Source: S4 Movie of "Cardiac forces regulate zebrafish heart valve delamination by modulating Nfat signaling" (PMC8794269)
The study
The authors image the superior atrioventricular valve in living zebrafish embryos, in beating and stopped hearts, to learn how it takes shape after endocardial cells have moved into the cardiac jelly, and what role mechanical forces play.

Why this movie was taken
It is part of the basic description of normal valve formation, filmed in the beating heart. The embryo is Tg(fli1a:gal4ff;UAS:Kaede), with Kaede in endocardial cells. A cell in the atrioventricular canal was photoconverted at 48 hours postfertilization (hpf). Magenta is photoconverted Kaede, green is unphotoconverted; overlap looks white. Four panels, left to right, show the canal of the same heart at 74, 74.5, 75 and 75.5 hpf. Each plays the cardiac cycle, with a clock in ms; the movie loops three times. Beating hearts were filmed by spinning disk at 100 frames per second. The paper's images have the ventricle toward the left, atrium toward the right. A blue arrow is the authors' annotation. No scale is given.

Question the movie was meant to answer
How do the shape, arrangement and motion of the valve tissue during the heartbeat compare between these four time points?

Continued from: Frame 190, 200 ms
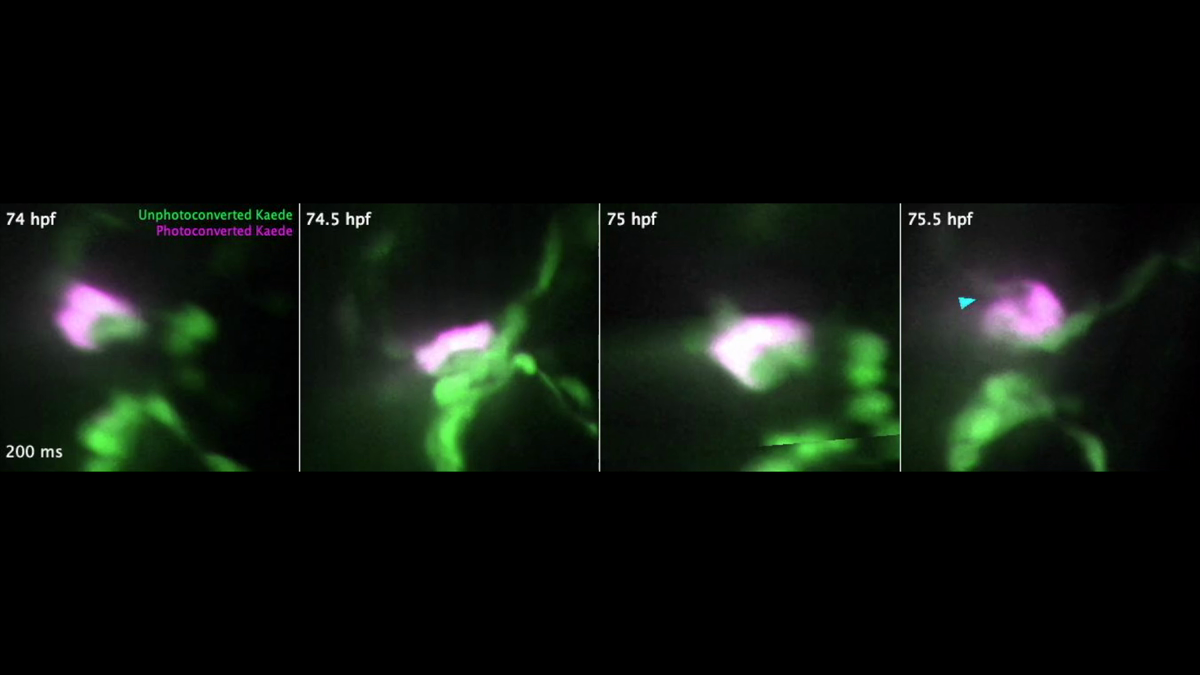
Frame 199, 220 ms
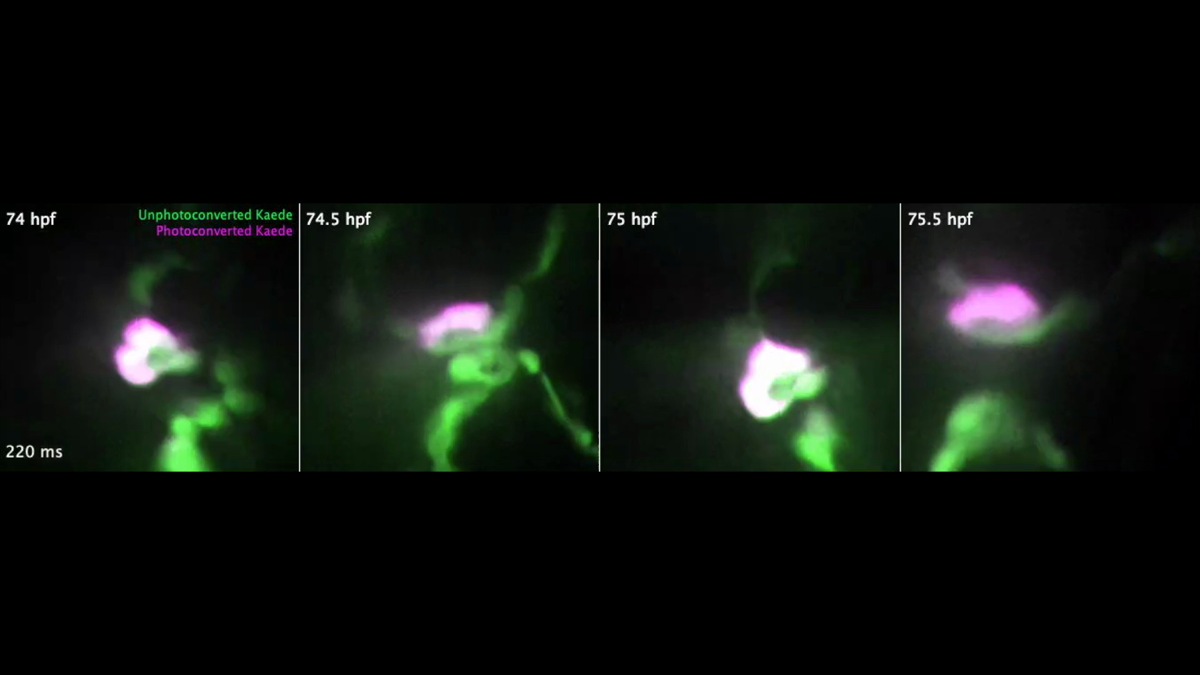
The superior cushions at 74 and 75 hpf complete their swing while keeping a common form: marked cells cup around an unconverted core that faces the atrium. At 74 hpf the cup existed by 200 ms, so this interval mostly carries it toward the atrium. It also tightens, and a notch deepens between two marked lobes on its ventricular side, as if a soft sheet or two neighbouring cells were bending together. The inferior endocardium gathers into a narrow column below, probably as the canal narrows. At 75 hpf the cup sharpens by 210 ms and the inferior wall arrives beneath it by 220 ms; a thin unconverted strand above the cushion may be endocardium tethering it.

At 74.5 hpf a cleft opens in the inferior endocardium as contact loosens, consistent with decompression.

At 75.5 hpf the fold flattens abruptly after 210 ms, but this step crosses the stored cycle's restart, so it does not show how the hollow is lost.

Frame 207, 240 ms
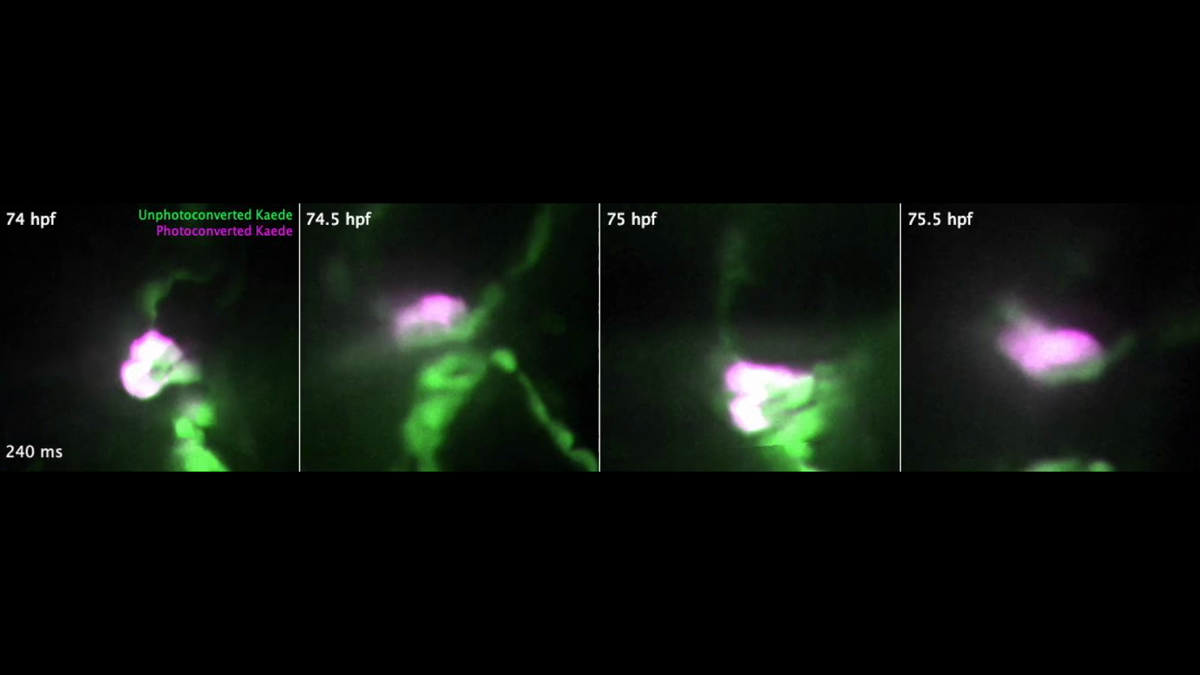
Closure at 75 hpf follows the same order as at 74.5 hpf: contact first, then deformation. The inferior endocardium reaches the cup by 230 ms, when its ventricular side is already notching. By 240 ms the cup's jelly-facing side has started to flatten toward the atrium and its core is pinched into slits, but the marked tissue is hardly longer and a thin line still separates the walls. Most of the spreading therefore follows full sealing, as in the start of this same replayed cycle. Closing pressure on soft tissue would probably do this.

At 75.5 hpf the cushion moves like an elastic sheet pulled from its atrial end. That end advances first while the ventricular end barely moves, lengthening the marked layer by about a third at 230 ms; the ventricular end then catches up and the layer shortens. The unconverted layer follows and the inferior wall drops away, fitting traction from atrial contraction, though blur may add to the stretch.

At 74.5 hpf a clear gap replaces contact by 230 ms, then both walls move toward the ventricle. At 74 hpf the inferior endocardium gathers beneath the cup without fully sealing. Both 75 and 75.5 hpf are already replaying their stored cycle.

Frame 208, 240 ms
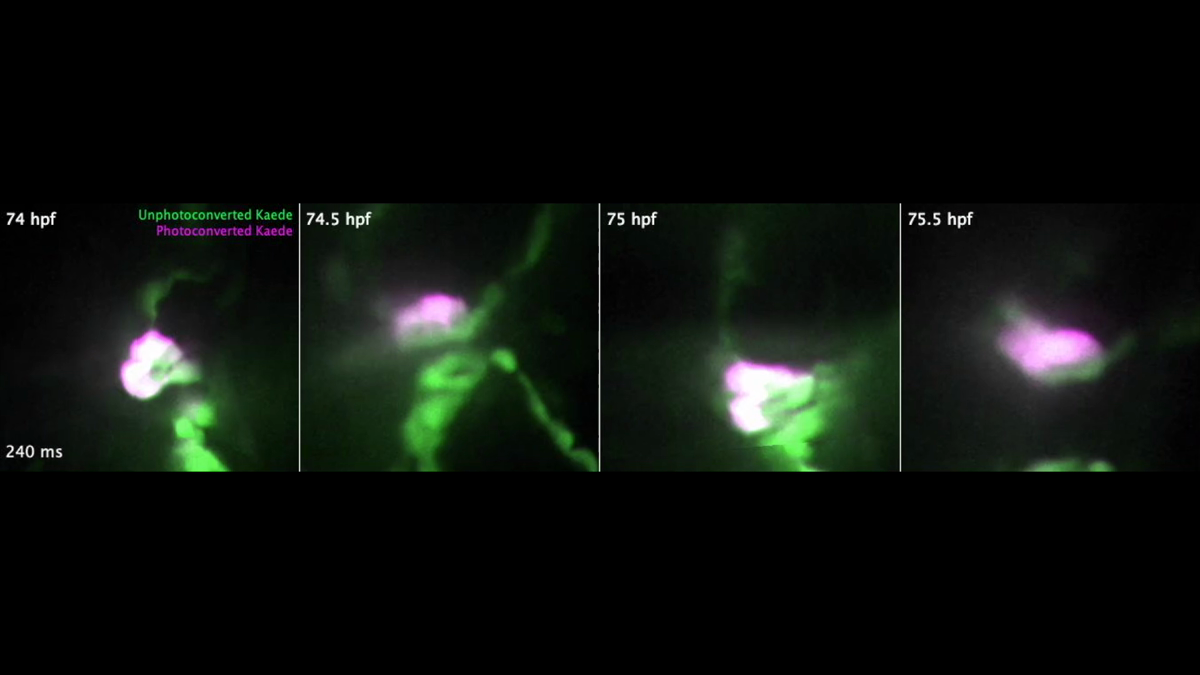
The valve tissue did not change between these frames: the clock reads 240 ms in both, and every layer, slit and contact matches in all four canals. This is one recorded instant held on display, so it shows neither a pause in the heartbeat nor that separate beats repeat exactly.

The instant still sums up the comparison. The 75 hpf valve is in near-complete contact and beginning to be compressed, with only narrow slits left in its core and beneath it. The 74 hpf cup is just short of closure, while the 74.5 and 75.5 hpf canals are open, with unconverted endocardium lining the lumen side of their marked cells. Since the valve passed through similar swinging and closing motions at each age, much of this contrast is probably cardiac phase. The jelly-side hollow that opened within the marked tissue only at 75 and 75.5 hpf is the better candidate for a lasting change, although differing focal planes could also explain it.

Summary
Each beat, the superior atrioventricular valve deforms as soft, two-layered tissue. Photoconverted cells lie mainly on its jelly and ventricular sides, with unconverted endocardium on its lumen and atrial side. The same heart passes through a similar sequence at all four ages, at different clock times. The open cushion swings toward the atrium and into the lumen, forming a cup or angled sheet (75.5 hpf, 10–40 ms; 74.5 hpf, 70–100 ms; 75 hpf, 180–210 ms; 74 hpf, 200–220 ms). The inferior endocardium then meets it (about 70 ms at 75.5 hpf, 160 ms at 74.5 hpf, 230 ms at 75 hpf), and the sealed tissue flattens or thins before the walls part. Late in the closed phase, a hollow opens on the jelly side at 75 hpf (90 ms) and 75.5 hpf (120 ms), before the walls separate. Atrial traction, flow and closing pressure probably drive these movements, but none was measured. Stored cycles last about 220–250 ms; later passes are replays.

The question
Partly answered. Layer arrangement and basic motion are shared, and many differences at any one clock time are cardiac phase: at 0 ms the 74 and 75 hpf canals are closing, while the 75.5 hpf canal is wide open. Comparing the end of closure and early opening is fairer. At 74 hpf (90–140 ms) and 74.5 hpf (200–240 and 0 ms), marked cells form a solid cushion over unconverted endocardium. At 75 hpf (90–150 ms) and 75.5 hpf (120–180 ms), an arrowed hollow with its mouth toward the ventricle opens within the deep, marked tissue. At 75.5 hpf, 140 ms, a marked limb backs the lumen-facing cells, bright marked cells form the atrial bend, and a thin, weakly marked roof lies against the canal wall. This suggests a two-layered leaflet beginning to separate from the wall between 74.5 and 75 hpf; such a split is known to take less than an hour in zebrafish (PMC13025464). One heart and one plane cannot exclude focal differences.

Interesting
1. The hollow opens before the walls part and is lost again as the canal opens widely, so a young split may gape only during part of each beat. It could open by elastic recoil or by ventricular fluid entering its mouth. Moderate confidence in the hollow, low in its cause, since cells could leave focus. Phase-resolved volumetric imaging with a jelly label and a blood-plasma tracer would show whether the space persists and what fills it.

2. At 74.5 and 75 hpf the inferior endocardium makes contact before most of the superior tissue's flattening or thinning, and it does much of the closing at 74.5 and 75.5 hpf. The two sides may carry different loads or differ in stiffness. Moderate confidence in the order, low in the cause. Tracking both walls alongside blood flow, then altering contractility or preload, would test this.

3. Unconverted cells repeatedly line the lumen side, while marked cells cap the ventricular tip and border the hollow. Position in the canal at 48 hpf may predict a cell's place in the valve. Low confidence, from one marked cell's labelled tissue. Converting cells at different canal positions and tracking them in stopped hearts would test it.

